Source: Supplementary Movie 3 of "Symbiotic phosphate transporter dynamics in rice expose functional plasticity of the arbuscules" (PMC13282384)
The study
The authors image living rice roots colonised by the arbuscular mycorrhizal fungus Rhizophagus irregularis. They study arbuscules, the branched fungal structures inside root cortical cells where nutrients are exchanged, and the rice phosphate transporter PT11.

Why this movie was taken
It is one of several time-lapses following individual arbuscules. Rice carries pSCAMP:eGFP-SCAMP (green), a marker of the plant membrane enveloping the arbuscule that also labels plasma membrane, and pPT11:PT11-mRFP1 (magenta), PT11 tagged and driven by its own promoter. Magenta also includes autofluorescence; mRFP1 tolerates lower pH than eGFP. The fungus itself is not labelled. Plants grew in an AMSlide chamber, were imaged non-invasively by confocal microscopy, and were returned to the growth room between images. Single panel, both channels overlaid; images every 2 h, printed clock 0 to 22 hours. The file has 36 frames, more than 2 h steps need, so time points may be repeated. Scale bar 20 µm.

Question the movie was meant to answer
How do the two signals and the shape of individual arbuscules change over time, and how do the signals relate to each other?

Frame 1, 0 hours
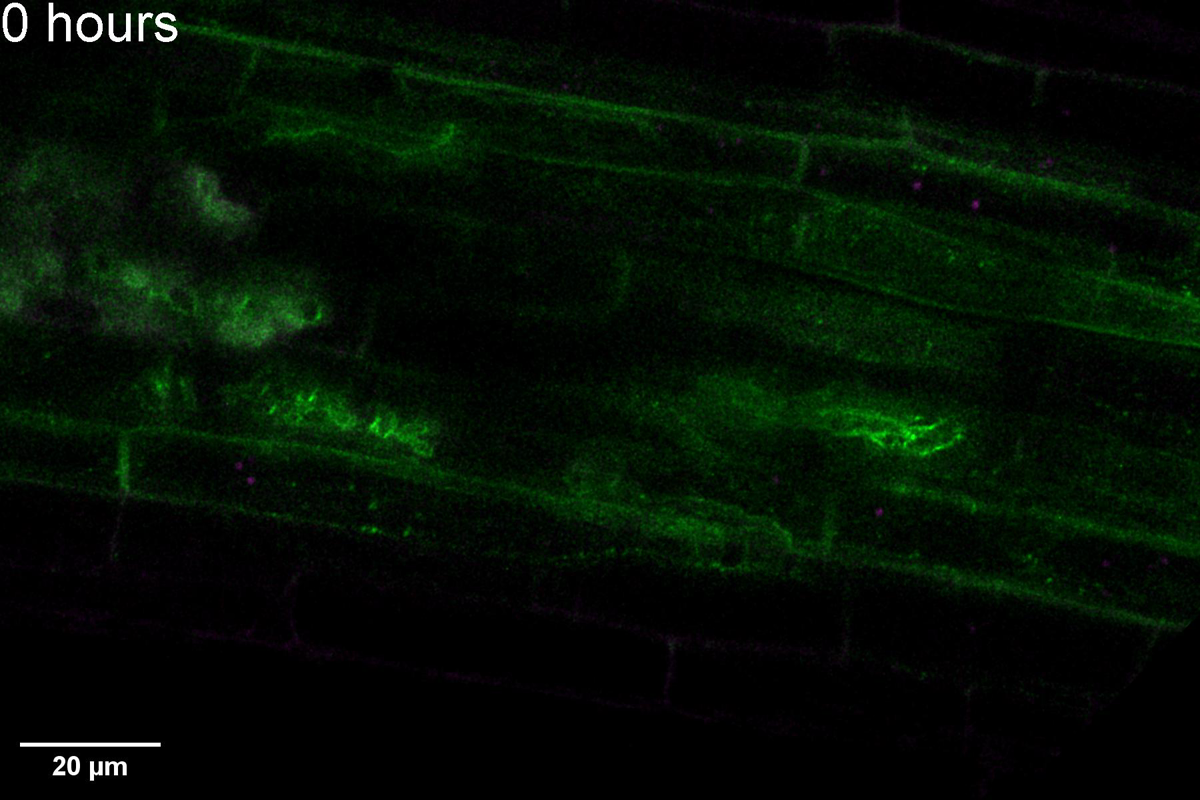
Rice cortical cells are hosting *Rhizophagus irregularis*, which enters a cell and branches into an arbuscule while the plant builds a periarbuscular membrane around every branch. Across that interface the fungus delivers phosphate, and the plant takes it up through transporters such as PT11, known from earlier work to reside on the membrane around fine branches rather than on the trunk. Because the fungus is unlabelled, its shape is read from the plant membrane wrapping it. SCAMP reports that membrane along with ordinary plasma membrane, so the movie can ask when PT11 joins an arbuscule, and which signal persists as it ages.

Neighbouring arbuscules seem to be at different stages. Several cells hold SCAMP-lined strands and short, coarse branches that fill only part of the cell, with no evident PT11; these are probably young, the membrane being laid down before the transporter accumulates. One cell has just a thin, wavy strand, possibly a hypha or an early trunk. In an adjacent group, SCAMP and PT11-channel signal overlap in dense, hazy masses, as expected of finely branched arbuscules already carrying PT11, although autofluorescence could contribute. The faint PT11-channel signal in outer cell walls and scattered specks is probably autofluorescence. One time point cannot separate growth from collapse; the coming hours should.

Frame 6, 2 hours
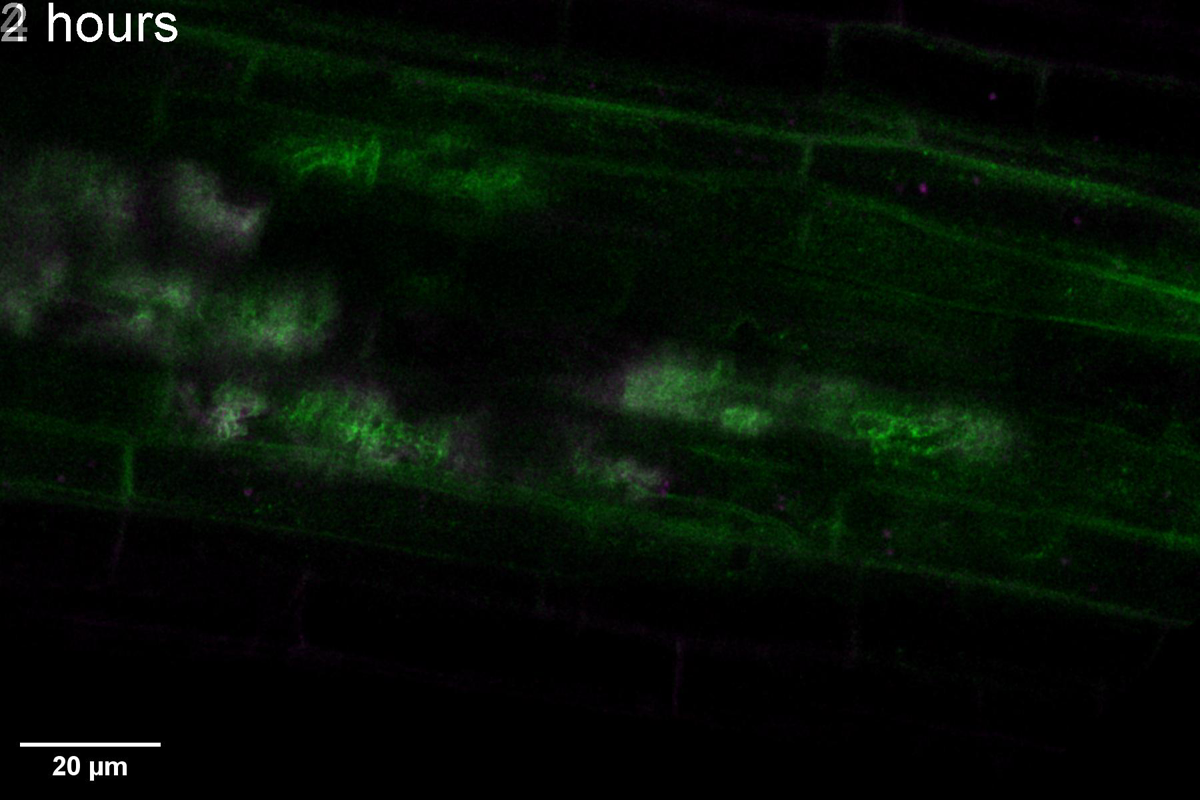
The young arbuscules are branching further and PT11 is now joining their membranes, which supports the earlier reading that SCAMP comes first. In the two cells that held only coarse SCAMP-lined branches, the branches have become a finer, wider mesh, and PT11-channel haze now surrounds it, extending past the brightest SCAMP strands. Nearby cells also gain dense patches of both signals. The plant is probably adding new membrane around fine branches and directing freshly made PT11 into it; slower mRFP1 maturation may exaggerate the lag. Signal that appears within hours and follows arbuscule shape is more likely PT11 than autofluorescence, though a shift in focal plane could contribute.

The cell with the wavy strand now shows upright SCAMP-lined branches, with a new SCAMP patch farther along, still without clear PT11. The strand was therefore probably an early trunk or hypha. This image blends the 2 and 4 hour time points, so exact timing within that step cannot be read.

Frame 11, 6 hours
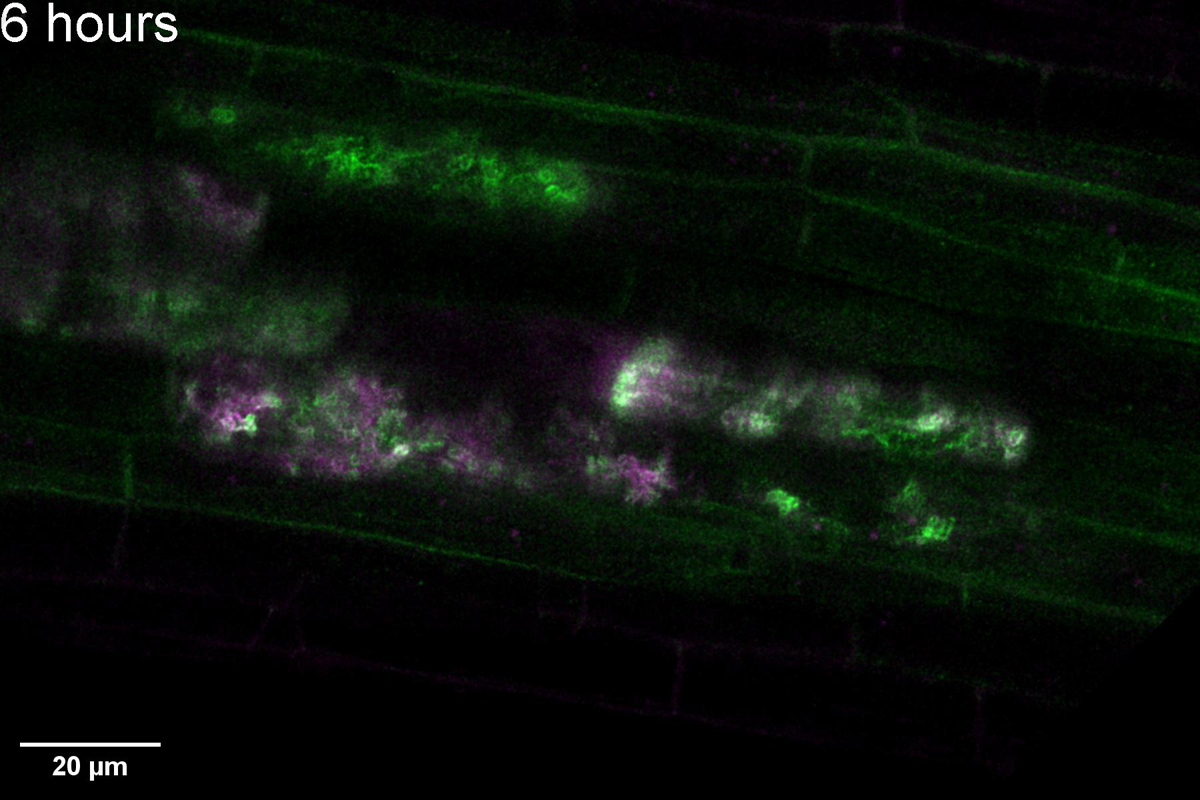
The plant is now enriching PT11 around established arbuscules while other cells are still laying down SCAMP-marked membrane. In the long arbuscule farther along the root, both signals strengthen together around the branches, but one coarse strand stays mostly SCAMP, which fits a trunk or thick branch that excludes PT11.

In the arbuscule nearer the dense older group, PT11-channel signal rises more than threefold between 2 and 6 hours while SCAMP rises only modestly. The branches therefore turn PT11-rich without losing SCAMP or their outline, as expected if transporter is loaded into membrane largely already in place. PT11 runs almost unbroken into a cluster farther along the file, so the cluster may belong to the same arbuscule.

The former wavy-strand cell fills with finer SCAMP branches and shows only a faint PT11-channel haze, strongest at one end, so loading there is probably just beginning. Two new SCAMP-rich tufts appear by 4 hours farther along the file and brighten, already with weak PT11-channel signal at 6 hours; they are probably fresh arbuscules. Diffuse PT11-channel signal without SCAMP builds up beside the long arbuscule, possibly mRFP1 in a vacuole or PT11 in transit.

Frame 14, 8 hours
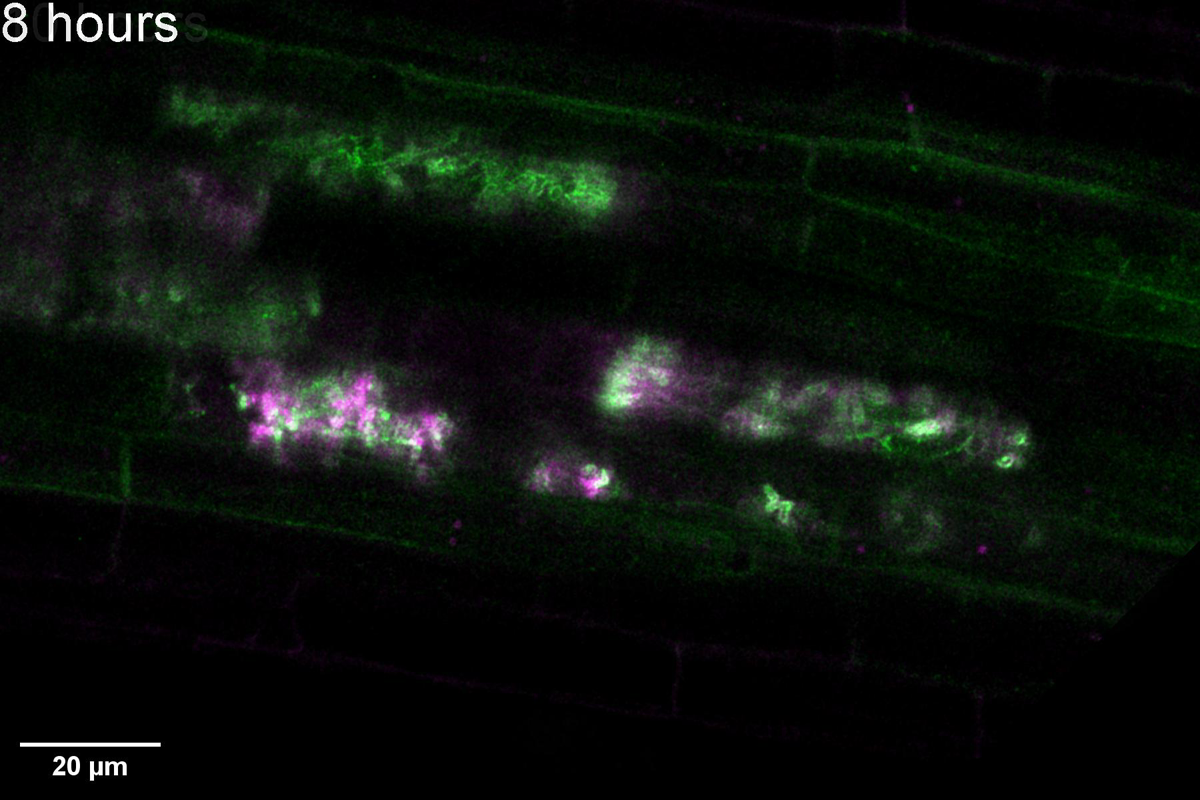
The PT11-rich arbuscule beside the dense older group has begun to collapse. Its branches draw in from both ends, shortening it from about 50 to 30 µm, and fine mesh gives way to compact clumps. The brightest PT11 and SCAMP patches become roughly 1.5 to 1.7 times brighter while the totals across the cell barely change, so existing membrane is probably being packed together rather than made. The cluster farther along the same file condenses too and moves at least 5 µm toward it. PT11 had almost joined the two at 6 hours, so they are probably parts of one arbuscule breaking up. Neighbours hold their positions, so a focal shift alone is unlikely. In Medicago, the MYB1 program makes hydrolases that degrade ageing arbuscules (PMC5784984), but this movie cannot show that.

Meanwhile the former wavy-strand cell keeps building: its SCAMP-lined branches sharpen and extend, and PT11-channel signal now follows them, brightest at one end, so loading is under way. The long arbuscule is nearly unchanged. One young tuft persists and now carries clear PT11; the other becomes diffuse, through finer branching or defocus.

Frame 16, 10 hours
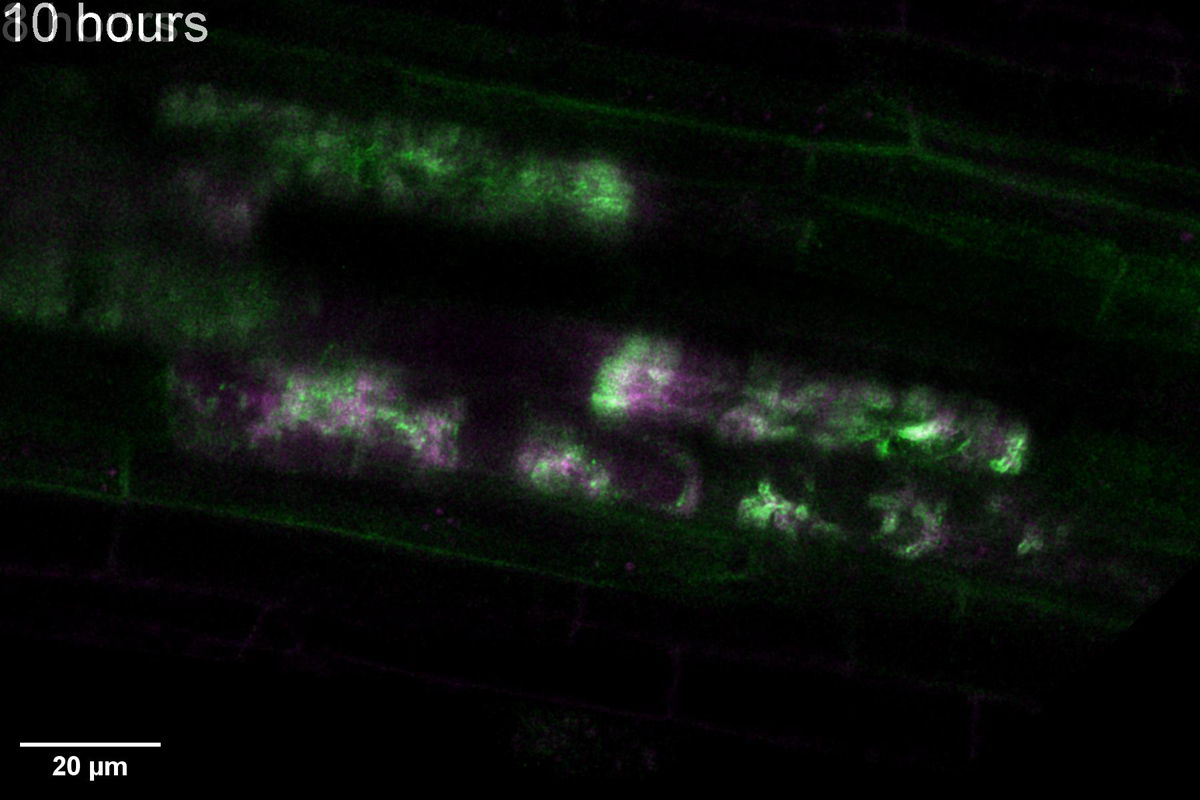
The collapse continues, and PT11-channel signal now spreads through the host cell. A smooth haze fills a compartment running about 75 µm, from a flat wall at one end to a rounded, SCAMP-edged tip at the other. It surrounds both the shrunken mass and the smaller cluster, so both probably lie in one cell. The brightest PT11 patches lose about 40% while the cell's total falls only about 15%, so the signal is mostly redistributed rather than lost. Acid-tolerant mRFP1 released into a vacuole that reclaims the vacated space would explain this. In Medicago, an arbuscule-associated defensin fusion also ends up in vacuolar compartments at collapse (PMC5784984). SCAMP stays on the mass, on specks and on a thin strand crossing the haze, perhaps cytoplasm. The old group loses fine detail while the lower file sharpens, so the focal plane has probably tilted or shifted too.

Farther along the file, the persistent tuft adds lobes and the diffuse one resolves into curled branches, both with PT11, consistent with young arbuscules growing, though better focus contributes. The long arbuscule holds steady. The former wavy-strand arbuscule now carries clear PT11 as well as SCAMP, brightest at one end.

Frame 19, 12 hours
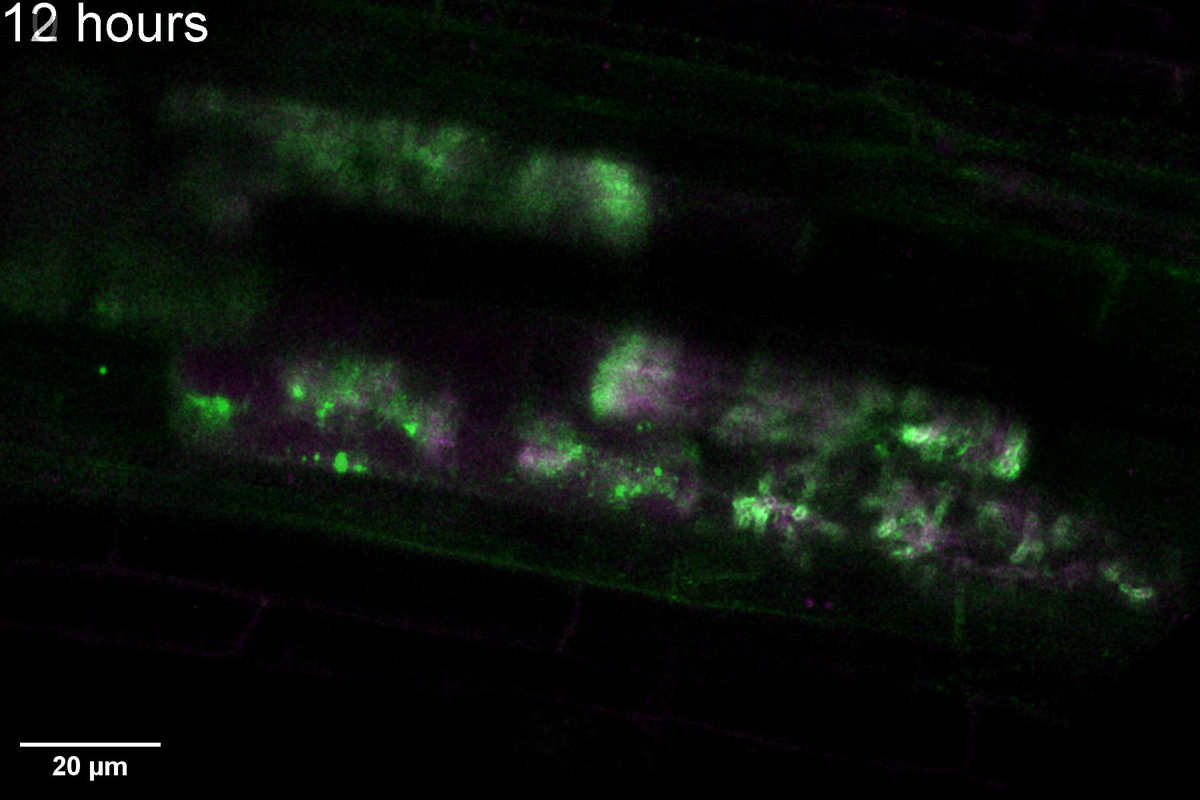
The host cell is probably now losing the continuous membrane around its collapsed branches. Between 10 and 12 hours, SCAMP gathers into compact bodies, the largest rounded one about 3 µm, within the fading mass and along the cell edge, plus a broader patch at the cell end. These carry little PT11-channel signal, while the strong PT11 patches fade further and the smooth haze persists through the cell. The bodies may be vesiculating periarbuscular membrane or clustered endosomes, since SCAMPs also label endosomes in other plant cells. Similar bodies lie beside young arbuscules in Supplementary Movie 4, so membrane breakdown is not their only possible source. At the rounded cell tip, SCAMP specks replace the outline, but PT11-channel haze remains, so the probable vacuole persists there.

The dense older group keeps fading and loses PT11 faster than SCAMP: their ratio has roughly halved since 8 hours. Defocus should dim both alike, so this group is probably declining too, although background could bias the ratio.

Farther along the file, the tufts gain curled SCAMP-lined branches with PT11 between them, and a new tuft appears beyond. Growth probably contributes, but blurring of the long and upper arbuscules shows that focus shifted too.

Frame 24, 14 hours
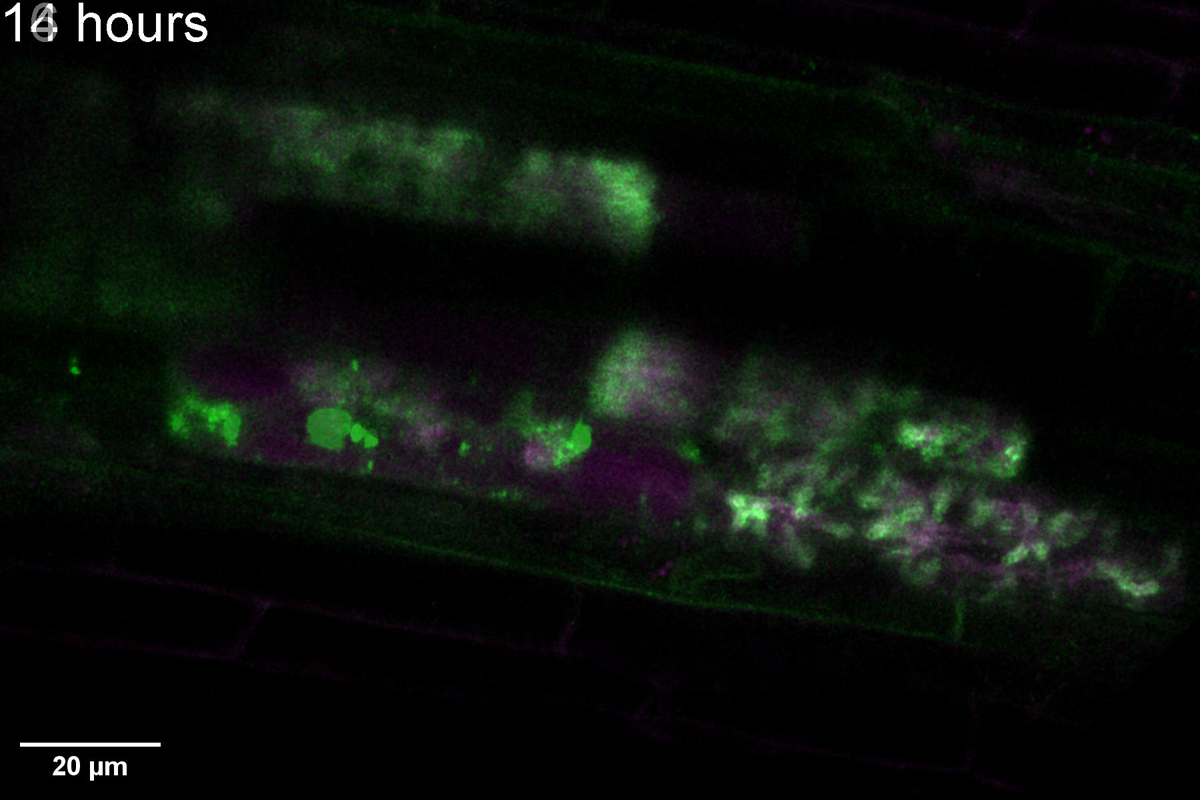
The host cell is probably still dismantling its shrunken arbuscule, with the two markers going different ways. The mixed mass fades further while SCAMP collects into fewer, larger bodies. Scattered specks give way to bodies of about 2-5 µm by 14 hours, and one of about 6 µm belongs to the blended-in 16-hour image. SCAMP's eGFP should face the cytosol, so their solid filling suggests packed membrane or trapped cytoplasm rather than simple vesicles; fusion is possible, but two-hour gaps hide it, and autofluorescent debris remains an alternative.

PT11-channel signal instead stays in smooth, SCAMP-poor compartments along the cell, clearest at its two ends. These are probably vacuoles retaining acid-tolerant mRFP1, perhaps cleaved from PT11. SCAMP specks clear from the tip beyond the smaller cluster, leaving the haze there more distinct. A fainter smooth patch is emerging beyond the still-intact former wavy-strand arbuscule.

Meanwhile, the young branches farther along form a denser SCAMP-lined network interlaced with PT11 and now link the former tufts, so neighbouring cells apparently build while this one breaks down.

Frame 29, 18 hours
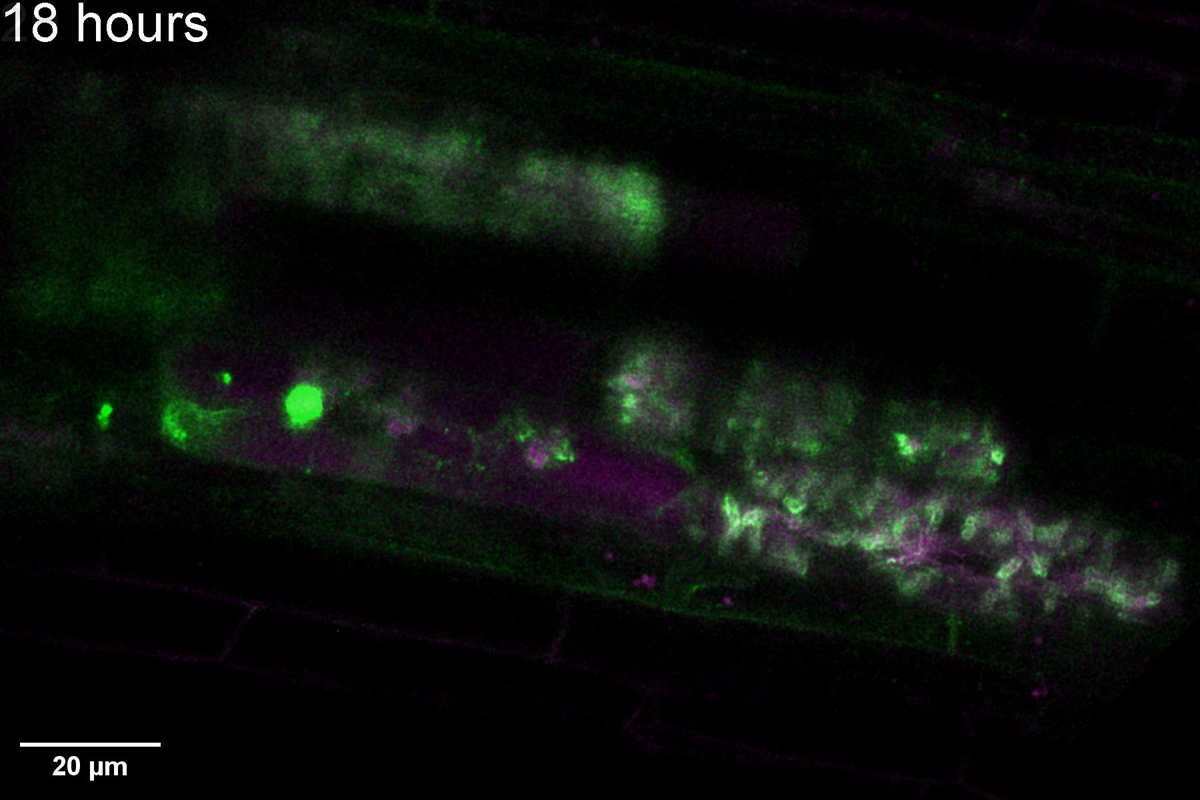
The host cell is probably in late clearance of its collapsed arbuscule. By 16 hours the SCAMP fragments beside the roughly 6 µm body are gone, leaving one compact, bright body there, which fits coalescence though no fusion is caught. By 18 hours an equally bright body of about 6 µm lies about 5 µm away. It is probably the same body, carried by cytoplasmic movement, so it seems loose in the cell rather than anchored to branches. The bodies at the cell end give way to a diffuse SCAMP patch with fine strands, possibly cytoplasm reorganising there. The smaller cluster shrinks to a remnant of about 5-7 µm with PT11-channel signal edged by SCAMP specks, and the smooth haze beside it strengthens.

The long arbuscule is starting to shorten, from about 62 to 55 µm since 14 hours, with both ends drawing in. Steady for the preceding hours, it is probably entering decline. A smooth PT11-channel patch also doubles in brightness beyond the former wavy-strand arbuscule, which has not shortened; it may be a vacuole receiving mRFP1 before visible collapse.

Farther along the lower file, SCAMP outlines branches as hollow loops, as expected of membrane wrapped around unlabelled hyphae, with PT11-channel signal in central strands, so this arbuscule still looks intact.

